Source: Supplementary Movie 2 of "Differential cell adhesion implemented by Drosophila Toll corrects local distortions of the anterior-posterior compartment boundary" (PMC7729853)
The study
The authors film the abdominal epidermis of living Drosophila pupae, where small epithelial cells called histoblasts proliferate and form anterior and posterior compartments. They ask whether the transmembrane receptor Toll-1 has a role in keeping the compartment boundary straight, and how any such role relates to Myosin II.

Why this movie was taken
It shows Myosin II in histoblasts in which Toll-1 is knocked down by RNAi; a companion movie shows control histoblasts. Single greyscale panel, confocal, cell apices seen face on. Bright signal is Myosin II, most likely the Venus-tagged endogenous regulatory light chain (sqh::Venus) used elsewhere in the paper. The paper distinguishes Myosin II at cell junctions (the cell outlines) from Myosin II in the apical middle of the cell (apicomedial). The clock runs from 00:00 to 10:00, read as min:s; 41 frames, so about 15 s apart. No scale bar is visible; the compartment of these cells, the exact pupal age and the RNAi driver are not stated for this movie.

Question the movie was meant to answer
How are junctional and apicomedial Myosin II distributed in Toll-1 knockdown cells, and how, if at all, do they and the cell outlines change over time?

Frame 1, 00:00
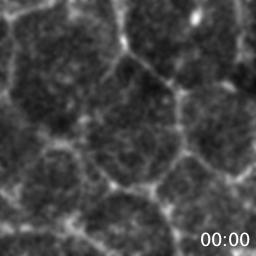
Histoblasts form a single epithelial sheet, seen here from its apical face, where adherens junctions join neighbouring cells and Myosin II pulls on actin. In epithelia generally, Rho kinase phosphorylates the regulatory light chain and so promotes motor assembly into contractile filaments. Junctional filaments tension and shorten cell edges, while the apicomedial network pulls the apex inward, often in pulses. Toll-1 is a transmembrane receptor with extracellular leucine-rich repeats. In histoblast clones it behaves as a homophilic adhesion molecule, and clones overexpressing it do not accumulate Myosin II at their borders (PMC9116419), so its loss may weaken contacts rather than change the motor. The experiment lowers Toll-1 and asks where Myosin II goes and whether the cell outlines change with it.

At the start, the cells keep a recognisable polygonal packing, with Myosin II outlining many of their contacts. The junctional pool is uneven: it is concentrated at several vertices and along some edges, yet the left flank of the central cell is only weakly and patchily marked. At lower left, one cell carries a broad band of myosin over its upper border. Apicomedial Myosin II forms a faint mesh with scattered puncta in most cells, but the cell above the right-hand cell already holds one dense focus, about three times as bright as the tissue average, perhaps a pulse caught under way. One frame cannot separate stable weak edges from a passing phase or slight defocus, and only the control can show what is due to Toll-1 loss.

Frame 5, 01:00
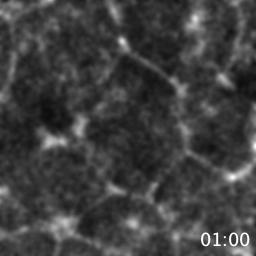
Apicomedial Myosin II coalesces within a minute in single cells, while the cell framework stays almost still. In the cell below, scattered apicomedial myosin gathers into one central focus, its peak rising from about 1.7 to 2.8 times the tissue average, most likely the building phase of an actomyosin pulse; its apex has not clearly shrunk. A smaller focus appears inside the right-hand cell at 01:00. The dense focus in the cell above it persists and gains a looser tail.

The junctional pool is also being rearranged. Along the lower edge of the central cell, myosin first forms a nearly continuous band, weakens in the middle from 00:45, and by 01:00 is split into patches near the two vertices. The contact between the right-hand cell and the cell above it fills in briefly and fades again, so some weak edges are passing phases, whereas the central cell's left flank stays patchy throughout. A cluster condenses where the central cell's upper-left border nears the lower-left cell. Its upper-right edge keeps a thin, continuous line, so the loss is not sheet-wide. The broad band over the lower-left cell shortens into a dense bar, probably as filaments contract together, though local assembly could also do this.

The vertices barely move, suggesting that these local forces are balanced or too brief to reshape the cells.

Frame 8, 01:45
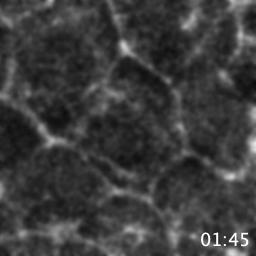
Apicomedial Myosin II coalesces in two cells over this interval. In the cell below, the central focus is brightest at 01:30, near three times the tissue average, then spreads into a looser mesh by 01:45. It has gathered over about a minute and a half and is now coming apart, as an actomyosin pulse would. Only that cell's upper border can be followed, and it does not draw in. In the central cell, diffuse mesh gathers beside the upper-left border, reaching about twice the tissue average, while the dense cluster at the lower end of that border loosens into a curved band. Because this mesh lies so close to the border, some of it may be junctional.

Junctions that were nearly empty a minute ago also reload. The contact running up and left from the lower-left cell's dense bar fills in progressively from 01:15, while the bar thins into a continuous line. The central cell's lower edge rejoins between its vertices, and its lower-left flank becomes a thin line by 01:45, so weak junctions in these knockdown cells can recover. A second strand appears beside that flank, inside the central cell, by 01:45; it is probably an apicomedial cable, though a membrane fold is possible.

The vertices stay nearly fixed: myosin rearranges much faster than cell shape changes.

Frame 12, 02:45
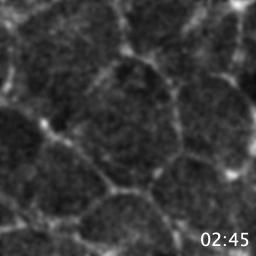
Apicomedial coalescence in the central cell peaks and ends, and Myosin II is left mainly at the junctions. The mesh beside the upper-left border draws into a star-shaped focus that is brightest at 02:00 to 02:15, about 2.4 times the tissue average, then loosens by 02:45 into an oblique band along that border. It therefore gathered and dispersed in roughly two minutes, consistent with a pulse that pulls against the border or ends on it. The focus in the cell below fades over the same minute.

The strand inside the central cell shortens toward its lower end, gathers into a small focus by 02:15, then breaks up until little but a punctum remains. This favours my reading of a transient contractile cable, though a flattening fold would look similar.

Meanwhile the lower-left flank, almost lost at 02:00, refills by 02:15 and becomes a straighter, continuous line, consistent with rising tension. Myosin also fills the contact between the lower-left cell and the cell below, and a short bar on the right-hand cell extends into an arc along its border. Disassembly in one pool and assembly in the other could explain this without direct transfer; focus shifts may contribute. The central cell's upper-right edge bows slightly outward, but neighbours stay the same and vertices barely move.

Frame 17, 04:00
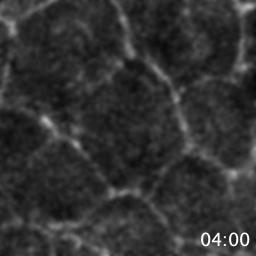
Junctional Myosin II is now consolidating along the central cell's right side. The contact with the right-hand cell is thin at 02:45, gains myosin in its lower half at 03:00 but stops short of the vertex, turns beaded at 03:30, then by 03:45 runs through that vertex along the contact between the right-hand cell and the cell below. Over this interval it gains about a third relative to the tissue as a whole. The upper-right edge also straightens, consistent with rising tension, though a gap opens near the central cell's top vertex. Neighbours remain the same.

The right-hand cell's apicomedial myosin rises diffusely from about 03:15 to 03:45 and fades, probably a weak pulse without clear apex shrinkage; its bright outer border dims too. The dense focus in the cell above, present since the start, has dispersed by 03:30.

The central cell's upper-left contact is briefly traced by a thin line at 03:30 before fragmenting, so the oblique band left there at 02:45 probably lay at least partly on the border. The lower-left flank thins again by 04:00. Edges therefore gain and lose myosin separately, arguing against a focus shift alone.

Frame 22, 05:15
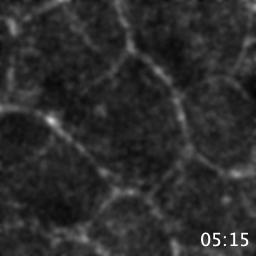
Junctional Myosin II keeps reloading edge by edge, and some edges do so more than once. The upper border of the cell left of the dense bar, which filled once before 01:45, is faint at 04:00. It gains myosin from its outer end by 04:45 and forms a continuous arc into the bar by 05:15. The central cell's lower-left flank, thinning at 04:00, again becomes a straight, continuous line, with a bead near its lower end. Repeated local filament assembly and disassembly probably explain this better than lasting loss.

The gap at the central cell's top vertex closes by 04:30, and the upper half of the upper-left contact sharpens from a loose band into a thin line by 05:15. That half now leaves the top vertex roughly 15 degrees further toward the upper-left neighbour than in the first minute, so this weakly marked border has given way a little although its vertex has not moved much. Meanwhile myosin thins slightly on the short bottom edge, so loading is not sheet-wide.

A small apicomedial focus appears in the central cell at 05:15, too recent to call a pulse. Neighbours are unchanged.

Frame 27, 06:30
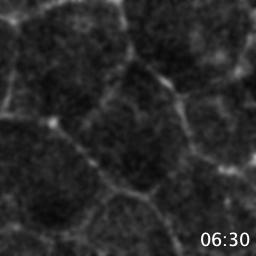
Junctional Myosin II shifts between adjoining edges of the central cell, although its right-hand and bottom edges hold their load throughout. The lower-right edge loads outward from the vertex with the right-hand cell at 05:30, covers about half its length by 06:00, and retreats by 06:30. Meanwhile myosin fills the contact between the two cells below and stays there, and the short bottom edge, beaded at 05:15, straightens into a continuous line, consistent with rising tension. Brief bursts of Rho kinase activity could drive these local cycles, though neither the kinase nor tension is measured here.

The upper-left contact begins to gain myosin as a broad band by 06:30, while on the upper-right edge the motor condenses into a short bar and leaves a gap below the top vertex that the two edges share. The lower-left flank runs nearly straight and continuous at 06:15. The dense bar at its upper end condenses to a spot as the adjoining arc dims and flattens.

The apicomedial focus seen at 05:15 is still there at 05:45 and fades by 06:00 without growing much, arguing against a strong pulse. New apicomedial patches gather in the cell above the right-hand cell, but no neighbours are exchanged.

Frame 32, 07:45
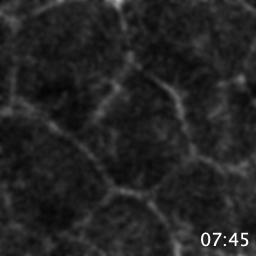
Myosin II concentrates on the central cell's upper-left border, and the left part of that cell's apex probably narrows briefly. A mesh beside the border, present at 06:45, merges into a beaded line by 07:30 that rises to about twice the tissue average, though it stops short of the lower-left flank. This is where myosin gathered at 02:00, some five and a half minutes earlier. As it loads, the line straightens and its upper part swings roughly 20 degrees into the central cell. The flank, straight at 06:15, meanwhile thins and bows into the same cell, by about 7 per cent of its length. Apicomedial contraction pulling both borders inward would explain this; the bright line could instead be a cable just inside the true border, and tension is not measured.

On the upper-right edge, which shares the top vertex, myosin does the opposite: it withdraws from the upper end, leaving a gap until about 07:30, then evens into a smooth curve. The spot at the flank's upper end persists to 07:00 and disperses by 07:30, while the adjoining arc broadens and bows into the upper-left cell.

In the cell above the right-hand cell, an apicomedial patch condenses by 06:45, loosens at 07:15 and largely disperses by 07:45, a brief pulse with no clear apex shrinkage. The right-hand cell's apicomedial myosin also rises. Neighbours are unchanged.

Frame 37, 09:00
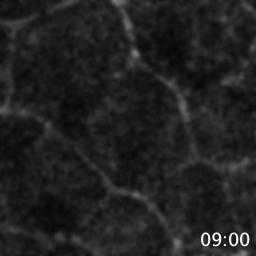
Junctional Myosin II drains from some of the central cell's edges while neighbouring edges join into continuous lines. The upper-left contact, sharp at 07:45, thins by 08:00, fragments by 08:15 and is nearly bare by 08:45, leaving a small punctum near the top vertex and loose mesh just inside the cell. On the upper-right edge, myosin first gathers into a dense cluster at the bend at 08:00, then evens out along the edge. By 09:00 it links through the top vertex to the contact above. The opposite behaviour of edges sharing that vertex argues for local filament turnover rather than a focus shift alone. The right-hand edge thins in its lower third from 08:00 to 08:45, so even this steadiest border is not held evenly.

A second line now runs along the lower-left flank and bottom edge into the contact between the two cells below, while the lower-right edge fades to a short stub. Such chains could transmit tension across several cells, but tension is not measured and the alignment may be brief. The flank's inward bow shrinks as the upper-left contact drains, consistent with a relaxing apex.

Apicomedial myosin remains a loose mesh without a lasting focus. Neighbours are unchanged and the vertices shift little. With the upper-left contact nearly bare, most of that border can no longer be traced, so its shape cannot be judged.

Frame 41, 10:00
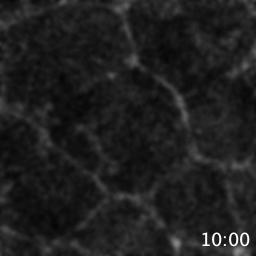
Junctional Myosin II is redistributed again as the central cell's edges reload. Its lower-left flank breaks into beads and almost empties midway at 09:30, then forms a faint line from 09:45, so the chain I described at 09:00 was brief. The lower-right edge refills faintly toward both vertices, and the contact between the lower-left cell and the cell below sharpens. Myosin on the right-hand cell's upper contact lengthens to 09:30, then fades before clearly spanning it.

The upper-left contact gains a passing line at 09:45. It leaves the top vertex about 25 degrees further toward the upper-left neighbour than the bright line at 07:45, so the border has probably swung back outward now that its myosin is gone, if both lines mark the same border. Beside the lower-left flank, an inner strand emerges by 10:00, much like the earlier one. It could be recurrent apicomedial assembly, a fold, or the central cell's own border with a corner of a neighbour wedged outside it.

The flank's upper vertex moves about a tenth of the flank's length toward the lower-left cell, beyond the slight drift of the sheet, but no neighbours are exchanged. Over ten minutes, these knockdown cells still assemble both myosin pools, with edges loading intermittently, and with borders that bow and swing while most vertices move little. Whether Toll-1 loss alters the amount, stability or coordination requires comparison with the control.

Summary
Histoblasts are held together at apical junctions, where Myosin II can tension cell edges, while an apicomedial network can pull each apex inward. In these Toll-1 knockdown cells both pools form. Apicomedial Myosin II coalesces and disperses in pulses of about one to two minutes: in the cell below (brightest at 01:30), beside the central cell's upper-left border (02:00), weakly in the right-hand cell (03:30) and in the cell above it (07:00); a focus in that last cell at the start lasts three minutes. Junctional edges load unevenly and reversibly. The central cell's lower-left flank is patchy at 00:00, continuous at 05:15, and breaks and partly refills between 09:30 and 10:00. Its right side and, from about 01:45, its bottom edge are the most consistently marked. Most pulses leave outlines unchanged, but when the upper-left border reaches about twice the tissue average near 07:30, that border swings inward by some 20 degrees and the flank bows in too; both have relaxed by 09:45. Local filament assembly and disassembly probably drive these cycles. No neighbour exchange is evident, although weak left borders cannot always be followed.

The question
The movie answers partly. Junctional Myosin II is discontinuous and differs between edges: compare the patchy left flank at 00:00 with its continuous line at 05:15, and the marked upper-left contact at 07:45 with its near absence at 10:00. Apicomedial Myosin II is mostly a faint mesh that repeatedly gathers into short-lived foci or strands. Myosin redistributes within tens of seconds, while vertices move little and borders bow or swing modestly. The signal falls smoothly by more than half by 10:00 without blurring, so bleaching is likely and absolute loss cannot be judged.

In the companion control, apicomedial Myosin II also coalesces and disperses, so this pulsing does not require loss of Toll-1. Control borders look more continuous, but its signal falls far less over time and these are single movies, so the difference cannot be assigned to Toll-1. In other work on histoblasts, Toll-1 binding between cells is reported to steady contacts against the area fluctuations that such coalescence produces (PMC9116419). That would predict pulses that persist and contacts that give way more easily, but this movie neither measures adhesion nor locates the compartment boundary.

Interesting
First, a strand appears inside the central cell beside its lower-left flank at 01:45 and again at 10:00. It could be a recurrent apicomedial cable, a fold, or the cell's true border with a neighbour wedged outside it. I am unsure which; imaging Myosin II with E-cadherin and a membrane marker would decide.

Second, myosin gathers beside the same upper-left border at 02:00 and 07:30, and only the second time do the borders visibly move in. The second pulse may have been better anchored to the junction, or the bright line may be a cable beside an unmoved border. I am moderately sure of the movement but not of its cause; a membrane marker with apical area measured over time, in control and knockdown cells, would test it.

Third, the upper-left and upper-right edges, which share a vertex, load oppositely from 06:30 to 09:00; their signals correlate at about −0.6 after 04:00, though one exchange dominates. They could compete for limited motor or receive separate Rho bursts. I am fairly sure of the pattern in this pair, less of the mechanism; Rho or Rho-kinase sensors, photobleaching recovery and edge-by-edge correlation in many control and knockdown cells would test it.

